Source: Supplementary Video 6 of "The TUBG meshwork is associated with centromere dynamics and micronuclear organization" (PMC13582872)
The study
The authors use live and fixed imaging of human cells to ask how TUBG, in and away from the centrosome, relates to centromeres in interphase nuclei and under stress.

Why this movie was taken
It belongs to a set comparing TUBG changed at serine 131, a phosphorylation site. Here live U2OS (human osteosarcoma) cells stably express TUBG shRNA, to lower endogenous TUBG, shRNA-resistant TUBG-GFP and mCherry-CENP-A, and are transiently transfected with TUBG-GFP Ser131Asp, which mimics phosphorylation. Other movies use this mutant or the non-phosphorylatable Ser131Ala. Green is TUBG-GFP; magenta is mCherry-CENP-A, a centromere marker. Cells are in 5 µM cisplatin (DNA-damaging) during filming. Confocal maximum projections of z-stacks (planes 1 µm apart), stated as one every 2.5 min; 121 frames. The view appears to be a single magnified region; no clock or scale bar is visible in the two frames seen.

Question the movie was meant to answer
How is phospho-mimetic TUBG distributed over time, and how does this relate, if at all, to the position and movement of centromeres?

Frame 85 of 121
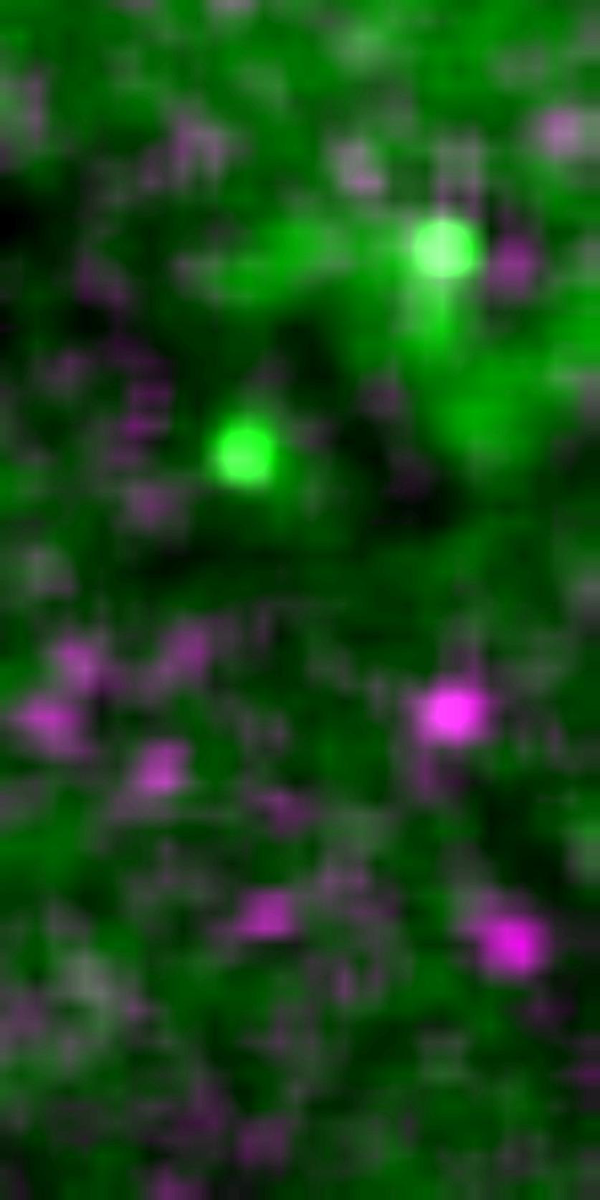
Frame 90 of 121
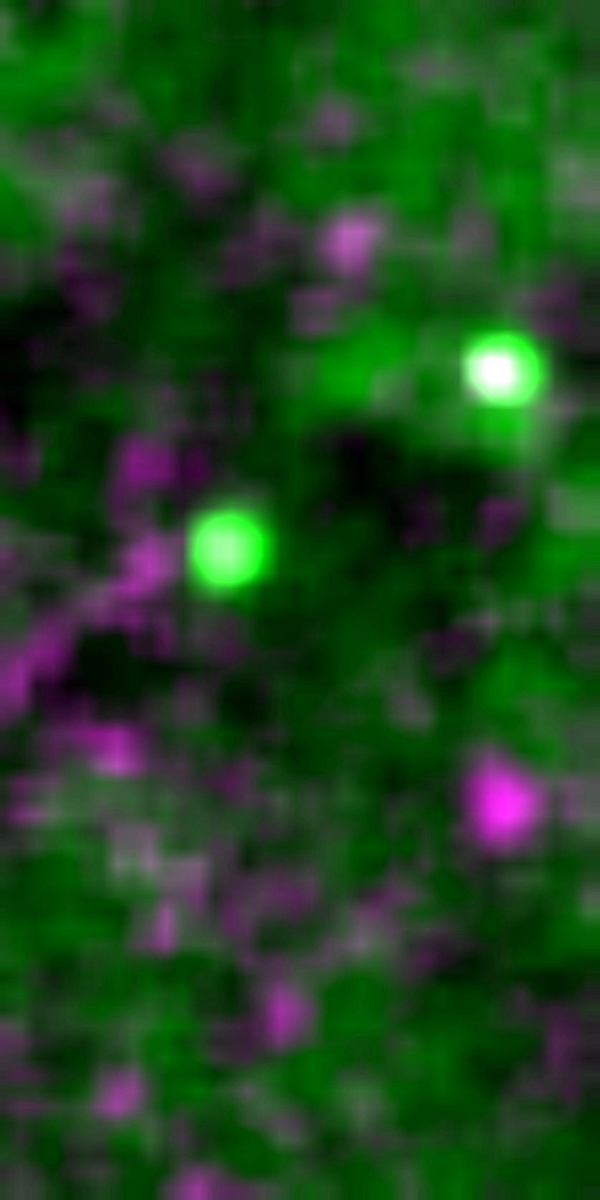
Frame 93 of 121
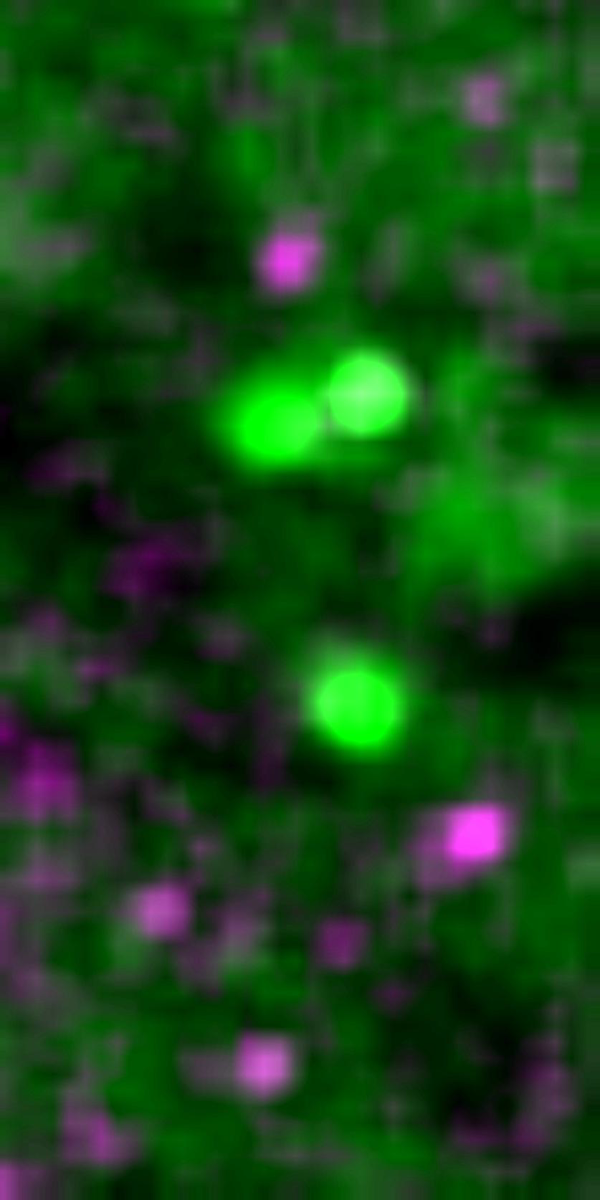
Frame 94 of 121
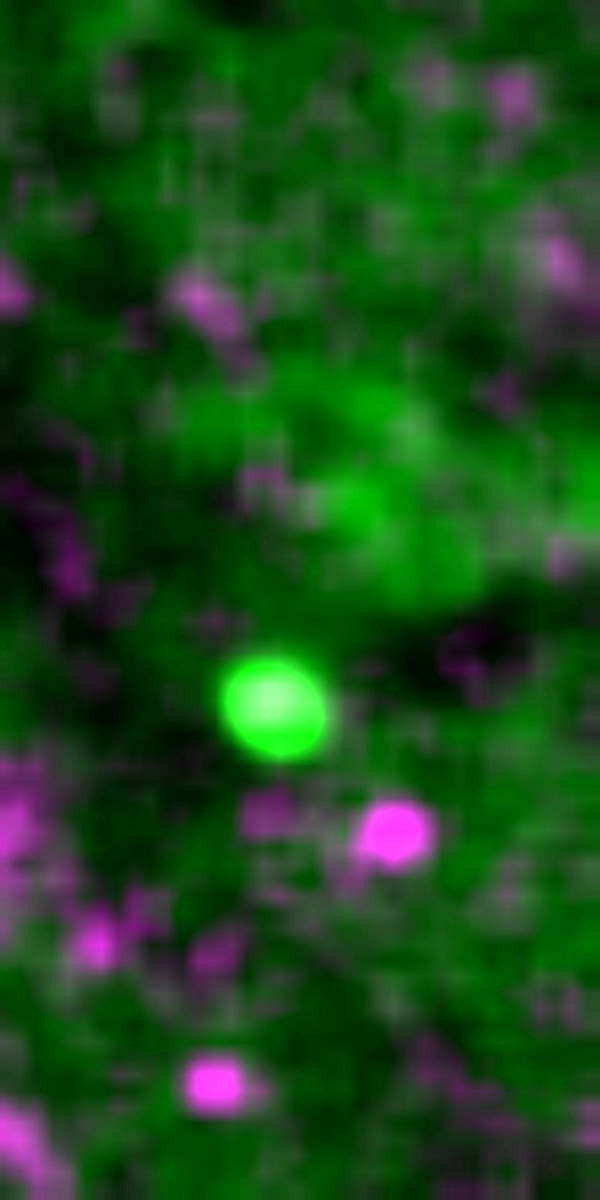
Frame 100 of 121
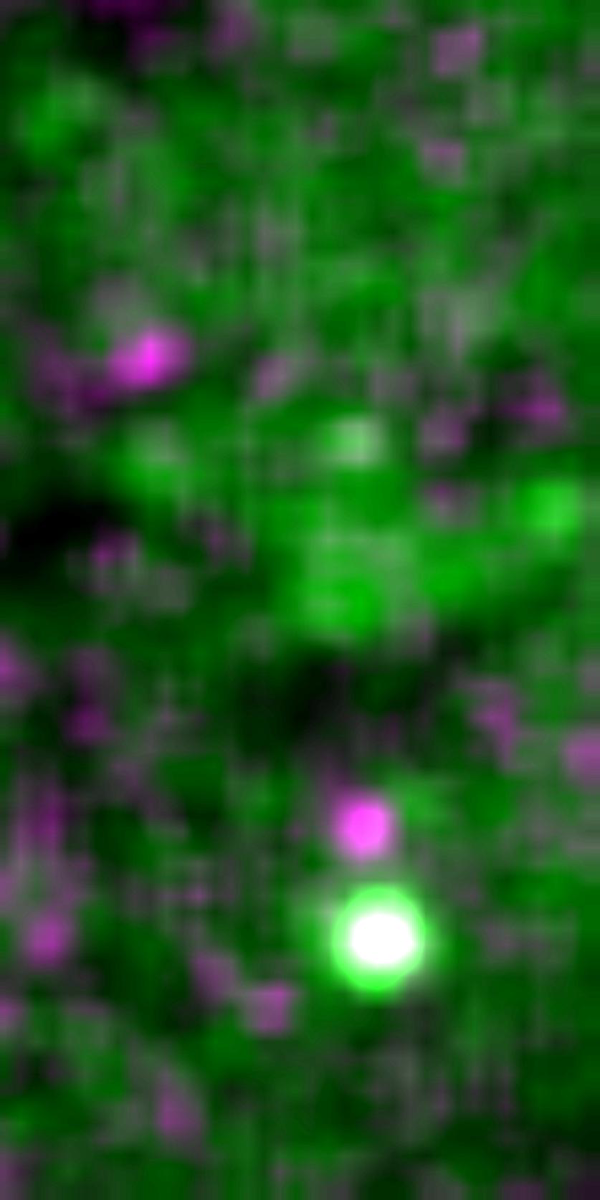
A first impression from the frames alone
TUBG bodies go from two to three to one within about 5 min. The second focus broadens and becomes two-lobed, three bodies are separate at frame 93, and one enlarged body with a pale core remains at frame 94. Such abrupt change suggests splitting followed by fast transport, overlap, coalescence or loss. The enlarged survivor fits two bodies joining or stacking. Fusion with relaxation to a round outline would point to liquid-like bodies, whereas persistent lobes would point to solid aggregates or centrioles. The steps are too coarse and the display too saturated to decide.

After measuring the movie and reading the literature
Bright protein dots overlap, then leave the view
In one cropped movie of a cisplatin-treated human cell, two bright gamma-tubulin dots appear to become three and then one within about five minutes, and brightness and position measurements fit separate dots overlapping and leaving the view better than lasting fusion, which is not excluded.

First, what cannot be tested: the movie holds only clipped maximum projections every 2.5 min, without separate planes. The identity of each focus, and how two were lost, is therefore inferred. This is one event in one cell, and Fig. 6c could not be opened.

The movie shows a magnified patch of a cisplatin-treated U2OS cell in which phospho-mimetic gamma-tubulin forms bright foci near a CENP-A-marked centromere. The counts reported by the first reader hold: two foci to frame 91, a two-lobed lower focus at 92, three foci at 93, one at 94.

I estimated light from the unclipped edges; artificial single and double foci on the same background were recovered well. The lower focus holds about one unit to frame 90, two at 92, one at 93, between one and two at 94 and little more than one at 95. A third focus was thus probably already stacked at 92, and a split is not needed.

The field slides 70-80 pixels between 93 and 94. Relative to the dominant centromere the lower focus hardly moves in 93-95, while the upper two are absent from their expected places inside the view. One may overlap the survivor for a frame; at least one is lost from the crop. The survivor's light then drops, which speaks against lasting fusion. However, its excess at 94 is larger than normal scatter, and from 97 to 109 it stays brighter than before (2.5-3.1 against 1.9). Fusion stays possible.

Two unsaturated or barely saturated movies give context. In Video 5 (same mutant) and Video 4 (Ser131Ala), foci appear, vanish and pass close. When a close pair becomes one, summed light is kept in 2 of 44 and 1 of 30 cases, while injected true joins keep it, with medians of 1.00-1.03. Most such changes therefore look like loss or missed detection. Still, 6 of 44 and 5 of 30 leave a focus over 1.25 times its brighter partner, so some joining cannot be dismissed. Candidates are not independent. My earlier count of none in 13 was too narrow and is withdrawn.

The paper reports two dynamic foci and associated centromere movement; I found no joining or splitting in the text and reviews searched. The nearest opened result is dynein-driven coalescence of gamma-tubulin-containing clusters in cells lacking centrioles (PMC9307276). What is left is one count change, best read as overlap and loss. Mechanism, liquid or solid nature, and any role of Ser131 or cisplatin are untested.

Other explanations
1. Lasting fusion at 94 (about 20%). For: 3.36 is nearer a double (3.6-3.8) than a single (2.0); later light stays higher; 2 of 44 Video 5 changes do keep the sum (frames 98-99 and 110-111). Against: 2.47 one frame later, earlier steady growth (about 0.5 to 1.9 over frames 79-90), additive changes rare. No single tracked event shows it.

2. Splitting of the lower body at 91-93 (about 10%; can coexist with overlap at 94). For: small side lobe at 91 (0.5). Against: light rises from about 2.4 to 3.9 between 91 and 92, so material was added rather than divided.

3. One moving body caught twice in the z-stack at 93 (about 10%). For: planes are taken in sequence, then max-projected. Against: two bodies' light at 92. A max projection does not add light from well-separated planes, so that excess also implies bodies within about one focal depth, or a brighter body. Not testable without planes.

4. Repeated or spliced frames (under 3%): frame differences 23-29 throughout 87-100. The field jump at 93-94 is real and inflates apparent motion.

5. Liquid, solid or centriolar identity: not testable; a round, clipped, blur-limited spot is no evidence of liquid behaviour.

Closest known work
Nearest opened: PMC9307276 (passages). In acentriolar AKAP450/CAMSAP2-knockout RPE1 cells, dynein moves gamma-tubulin-containing pericentriolar clusters that coalesce into one compact organising centre. Same: mobile clusters coming together. Different: CDK5RAP2 imaged live, no centrioles, no Ser131 mutant or cisplatin. What is left as new: only that one group of Ser131Asp foci changes count 2-3-1 beside a centromere, with overlap more likely than fusion.

PMC13582872 (source, opened): two foci and coordinated movement; no count change found.

PMC6214090 (passages): gamma-tubules nucleate on cytosolic gamma-tubulin foci; no join or split found.

PMC8219688 (passages): live gamma-tubulin-GFP and moving pericentriolar material; no focus fusion found.

PMC4118101 (title and opening only): SadB and Ser385 phosphorylation.

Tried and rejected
My first Video 5 test (0 additive of 13, frames 40-85, no positive control) was too narrow. With injected joins and all frames to 121 it is 2 of 44, so 'never additive' is withdrawn. Candidates are not independent: several are one weak neighbour crossing the detection threshold in the bright meshwork, and no candidate in frames 86-120 or Video 4 was inspected by eye.

Unconstrained multi-body fits were unstable over the meshwork and were replaced. A registration script failed and was rerun. Video 6 as a crop of Video 5: template scores 0.51-0.62 at inconsistent places, so no match. A second lobe at 96 (2.58 and 1.45) was not used as evidence, as it lies near the centromere's expected place. Pale core as a sign of fusion: it varies from frame to frame in the magenta channel, so dropped.

